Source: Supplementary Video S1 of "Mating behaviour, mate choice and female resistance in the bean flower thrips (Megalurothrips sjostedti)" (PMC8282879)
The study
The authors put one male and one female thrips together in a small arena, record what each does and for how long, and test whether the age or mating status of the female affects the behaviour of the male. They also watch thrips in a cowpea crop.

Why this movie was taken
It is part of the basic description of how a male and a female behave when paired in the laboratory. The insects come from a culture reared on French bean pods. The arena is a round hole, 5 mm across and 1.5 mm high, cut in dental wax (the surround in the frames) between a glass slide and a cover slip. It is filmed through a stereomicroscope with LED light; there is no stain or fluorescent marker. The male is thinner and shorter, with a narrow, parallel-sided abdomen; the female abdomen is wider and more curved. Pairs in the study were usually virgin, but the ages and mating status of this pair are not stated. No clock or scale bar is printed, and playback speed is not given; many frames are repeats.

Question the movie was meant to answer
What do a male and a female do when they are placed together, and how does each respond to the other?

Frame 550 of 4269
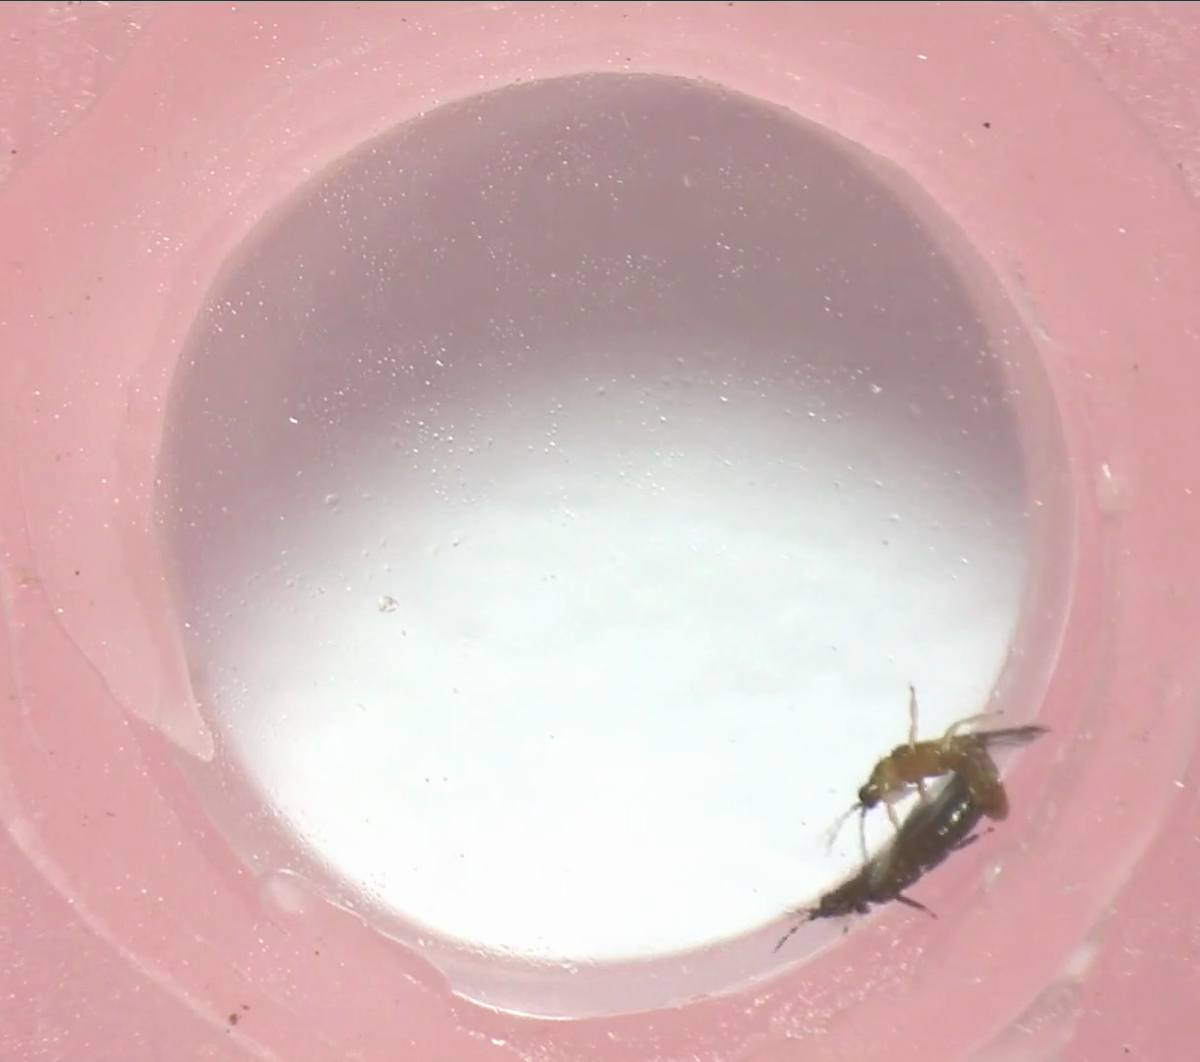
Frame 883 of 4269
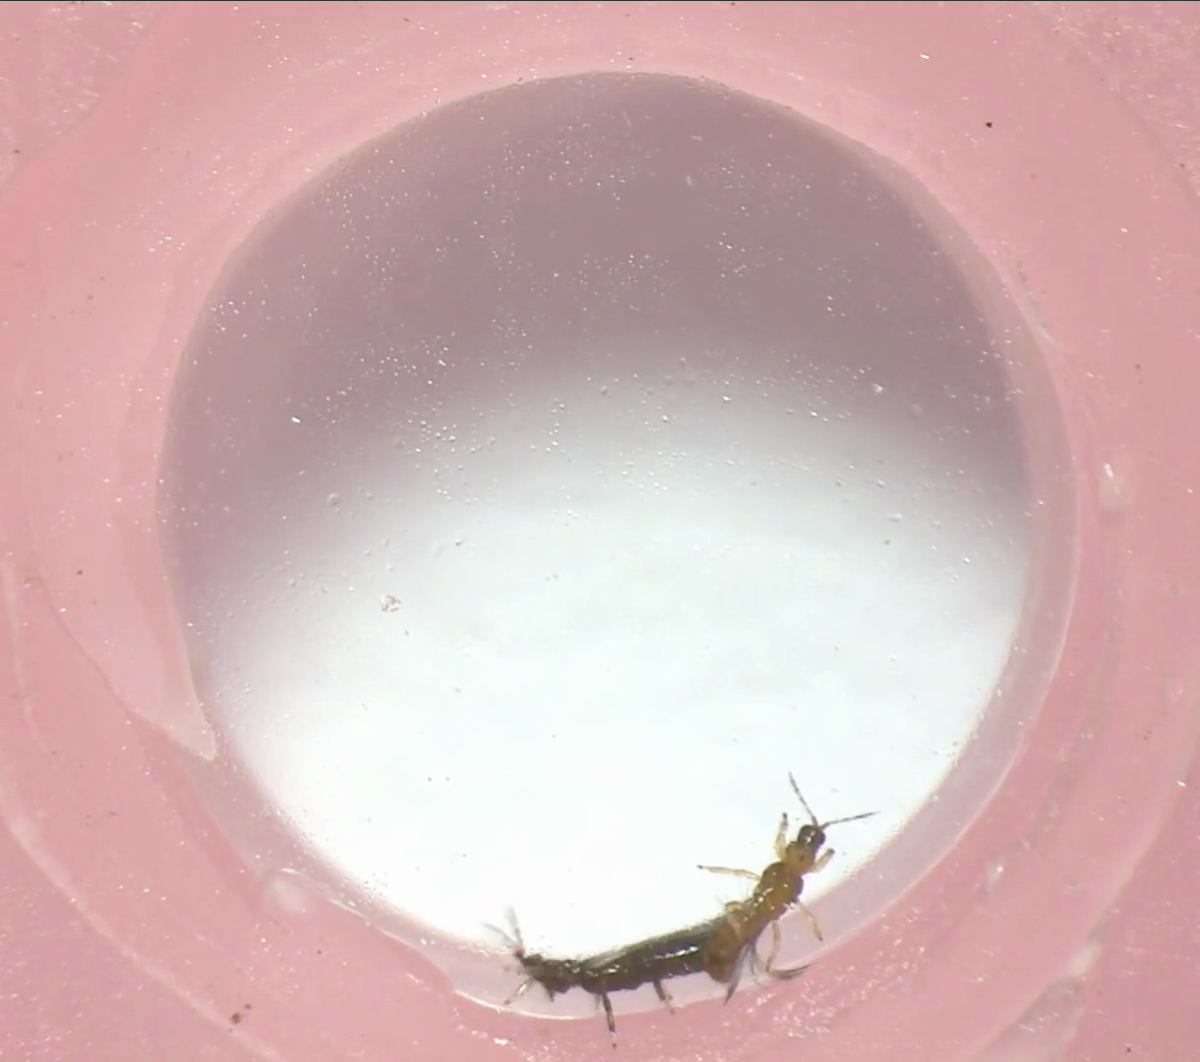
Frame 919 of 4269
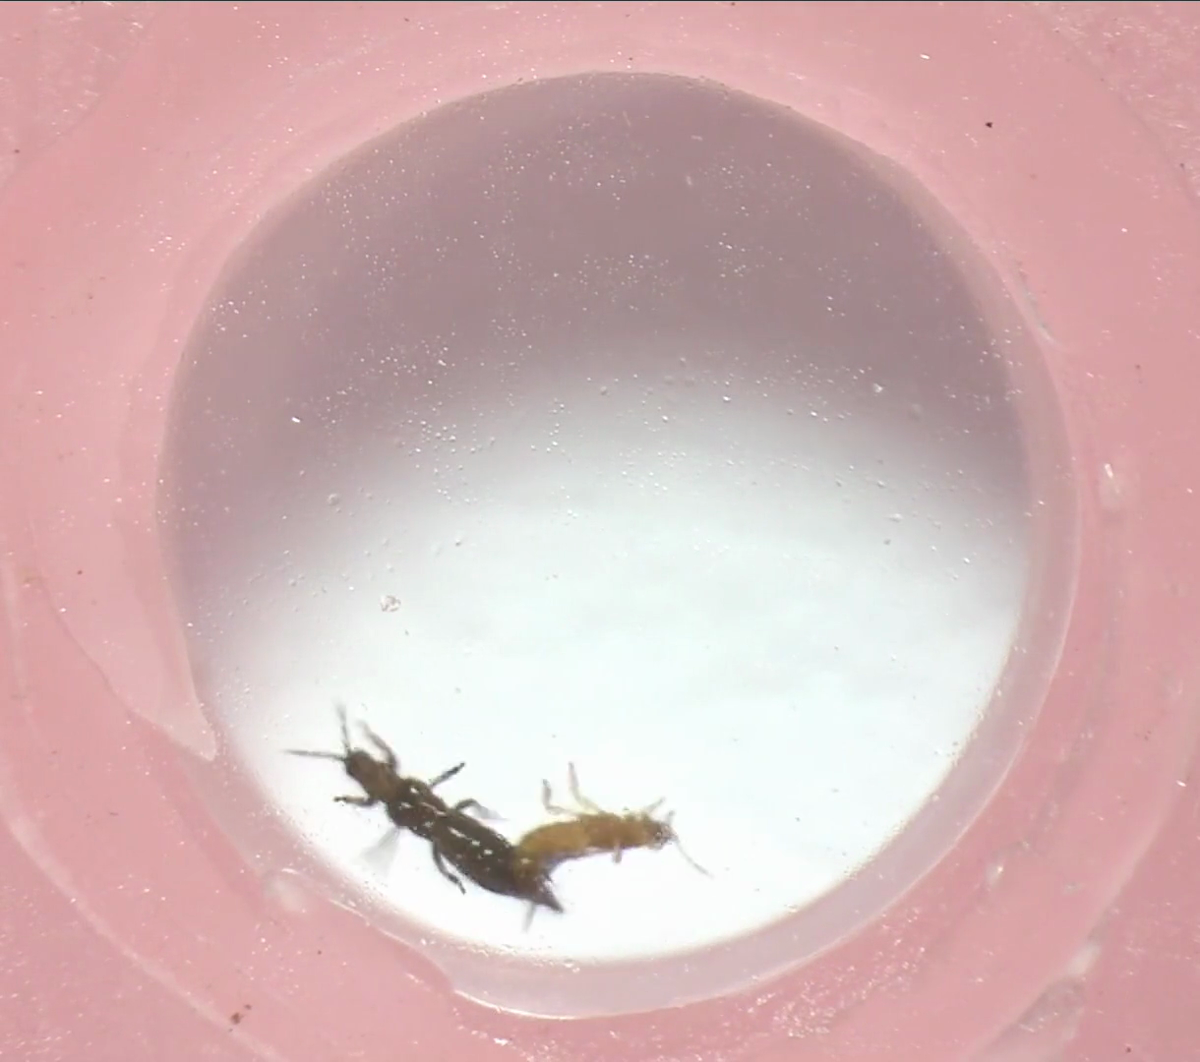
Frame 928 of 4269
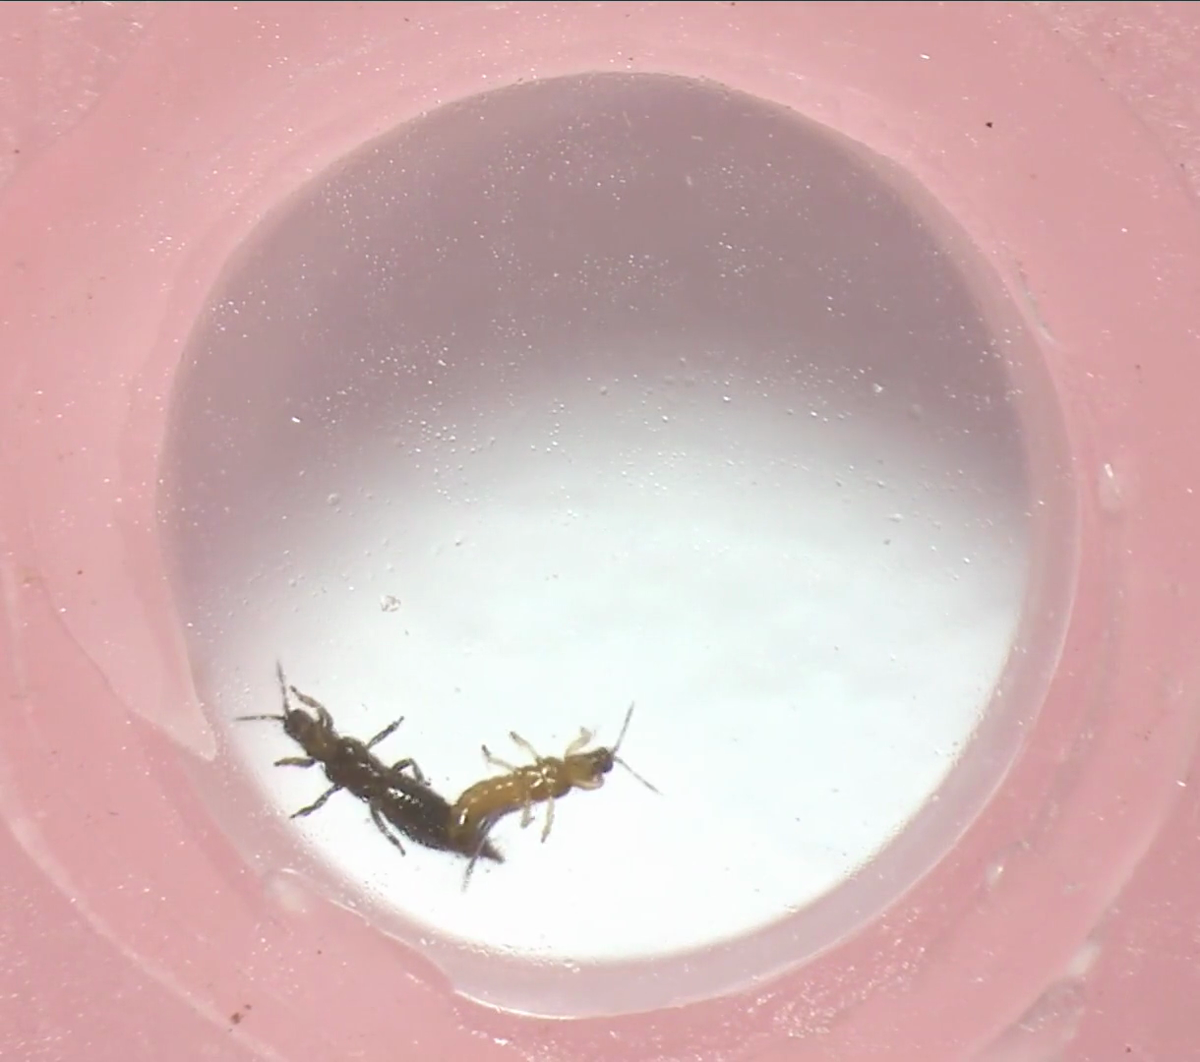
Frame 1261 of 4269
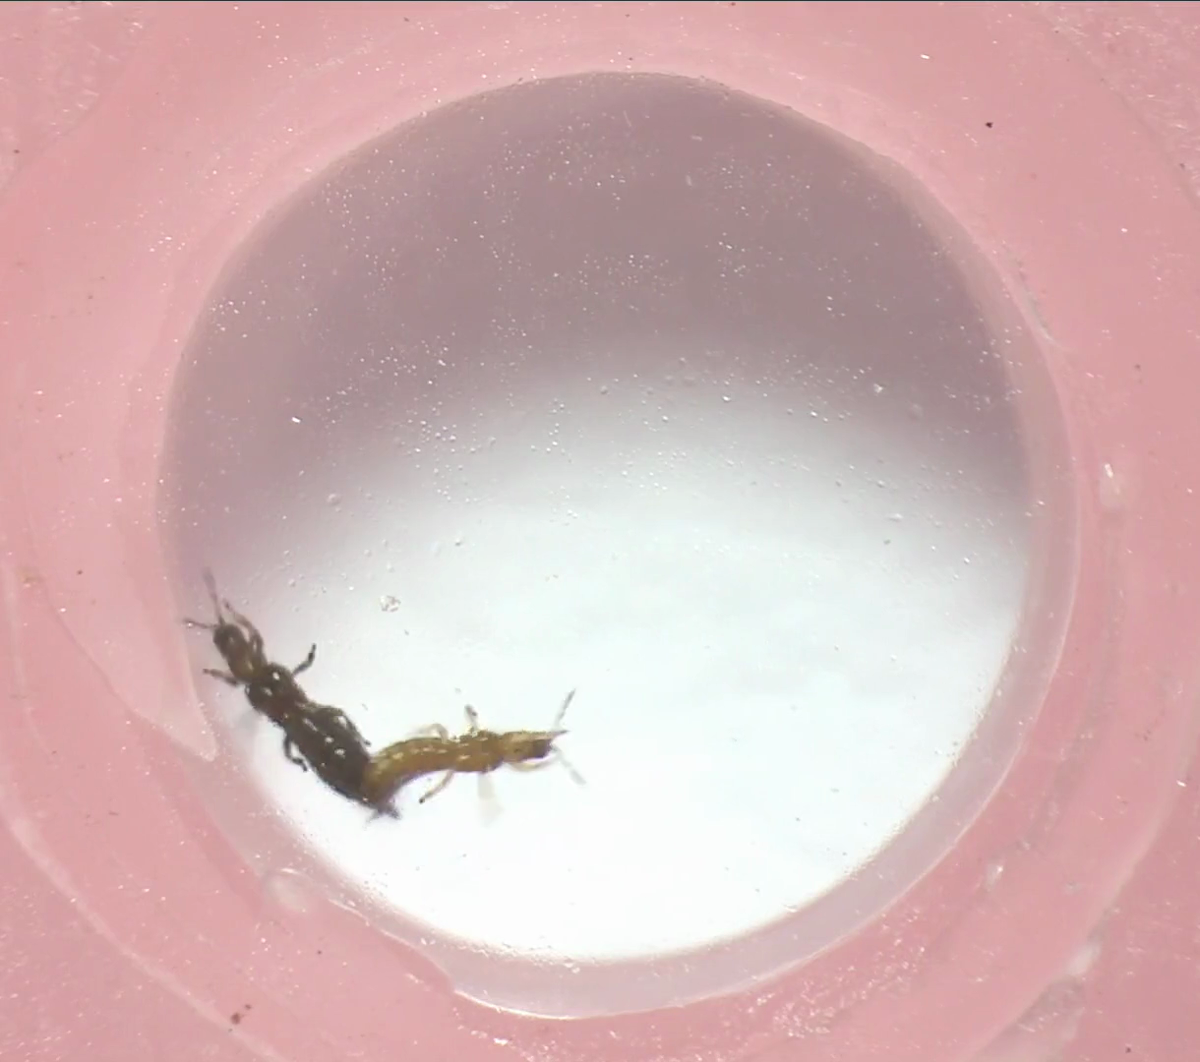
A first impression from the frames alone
Both partners seem to stand the same way up while facing opposite ways, so his abdomen or genitalia must be twisted. Seen: from frame 928 his legs appear to arise from the face turned toward us, as hers do. His abdomen arches over the visible face of her tail end, and its shape and segment visibility near the joint change in small steps. Inference: a male who hooks beneath a female and then turns to face away needs rotation somewhere, in the abdomen, the terminal segments or the genitalia, to keep his feet on the same pane. The straightening at frames 4231-4267 may be this twist unwinding.

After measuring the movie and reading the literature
Mating thrips stay same way up, tails joined
In one filmed pair, a mating male thrips climbs off and faces away from the female while both keep their feet on the same glass, which may require rotation somewhere near the joined tail ends, although no twist can be seen.

The test that matters, which surface of his tail meets hers and where his segments turn, cannot be made in this film. The twist is untested; it was seen in 0 of 1 pair.

What is seen, in 1 of 1 pair, is a posture. At frames 537-561 he is on her with his abdomen curled around her tail; by 609 he has swung off to face away. From 929 to 4265 both undersides face us in 20 of 20 frames inspected. A fixed mark on the glass overlies his body as he slides past, so the pane lies between him and the camera. What looks like his abdomen arching over hers is therefore passing beneath hers, as in the paper's photograph from the back.

The slow changes at the joint are also real, about ten times the drift of still wax and not tied to compression. But they do not point to the joint. His trunk swings 6.8 degrees in the plane of the glass while the tail end turns 1.3, and after registration trunk and joint keep the same residual change (6.68 and 6.71).

The inference has some force. Headings differ by about 120 degrees and his abdomen bends 34-51 degrees in the plane. In a rigid model, belly-to-belly tips with both insects on one pane demand half a turn; contact with the back of his tip demands none. Any roll must sit in the last small segments, the soft organ, or partly in the female.

The claim that the final straightening unwinds a twist is not supported. The bend falls to 12 degrees and the bodies approach tail to tail (153 degrees by landmarks, about 166 by masks), yet at 4265 both are attached and still belly to camera. A belly-to-belly lock would need the full half-turn even then. His cross-bands look regular to the pale tip. His abdomen is narrower at 4241, which may be stretching or slight roll; that is left open.

The paper describes and photographs the curl beneath her, the V and the walking apart, but not genital orientation; its remaining figure is about resistance times. The V is known in western flower and onion thrips. Half-turn twisting for tail-to-tail mating on one surface is established in earwigs.

The result is modest: a sound posture already in print, an untested anatomical inference of a known kind, and an unwinding claim that the frames do not support.

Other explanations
1. The twist runs along his abdomen and unwinds at 4231-4267. For: the abdomen straightens; it is narrower at 4241 (29-34 against 35-42 px), which could include roll. Against: at 4265 he is nearer to tail-to-tail, both still belly to camera and attached, so a belly-to-belly lock would still need the full half-turn; what falls is the sideways bend (51 to 12 degrees). 0.1.
2. No roll: the back of his tip meets her underside or his organ points upward (model). Not excluded; 0.25. How it fits the curled coupling at 537-561 is unresolved.
3. She does part of the rolling. For: her abdomen is strongly arched and seems rolled in Fig. 1d; females flip and twist while resisting. Against: in the movie she lies flat. 0.25 as a contribution.
4. They are opposite ways up. Against: 20 of 20 frames, the glass mark over him, wings of both visible in Fig. 1c. 0.03.
5. The joint steps are compression or focus artefacts. Against: not synchronous with refreshes, ten times wax drift. 0.05.
6. The joint steps are local twisting. Against: trunk residual equals joint residual after registration (6.68 and 6.71), and in-plane swing is 6.8 degrees. 0.1.

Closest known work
All read as passages around search words, not in full.
PMC10621853 (opened), earwigs: nearest mechanical match. Genitals lie on the lower side in both sexes; males on one surface twist the abdomen about 180 degrees to couple end to end, while a flat species couples upside down on the opposite wall. It states that such twisting is known in Diptera, Heteroptera, some Hymenoptera and Lepidoptera. Differs: other order, and the twist comes before coupling.
PMC6797189 (opened), Frankliniella occidentalis: same abdomen bent underneath, V-shape and walking apart; no torsion in the passages read.
PMC8945011 (opened), Thrips tabaci: bending beneath, 'twist of their abdomen' to find position, V after falling off; twist not measured or tied to the V.
PMC6338758 (opened): end-to-end and male-above need opposite genital orientation in flies.
PMC7074569 (opened): hangingfly males twist about 180 degrees temporarily.
PMC9317315 (opened): female thrips anatomy; nothing on coupling orientation.
Left as new: only the unproved suggestion that thrips store such a turn during the V. Older thrips morphology is mostly outside this search.

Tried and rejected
Colour masks gave stable axes at rest but lost parts of the male during separation, so angles are from hand-placed landmarks; the two disagree at 4265 (about 166 against 153 degrees). Abdomen width as a sign of roll: ambiguous, and spoiled by wing fringe at 4265. Specular highlights cannot measure roll. Wing fringes on one side near the joint (929-1097) could mean partial roll or just straight wings beside a bent abdomen. The V opens on his right in movie and Fig. 1c, but two views say nothing about handedness. Rigid registration failed as a twist detector: residuals were the same in trunk and joint. A check failed on memory, rerun as a check. Searches 13-15, 21-23, 26-28 and 34 found no study of torsion in the thrips V. Only every eighth frame was available.

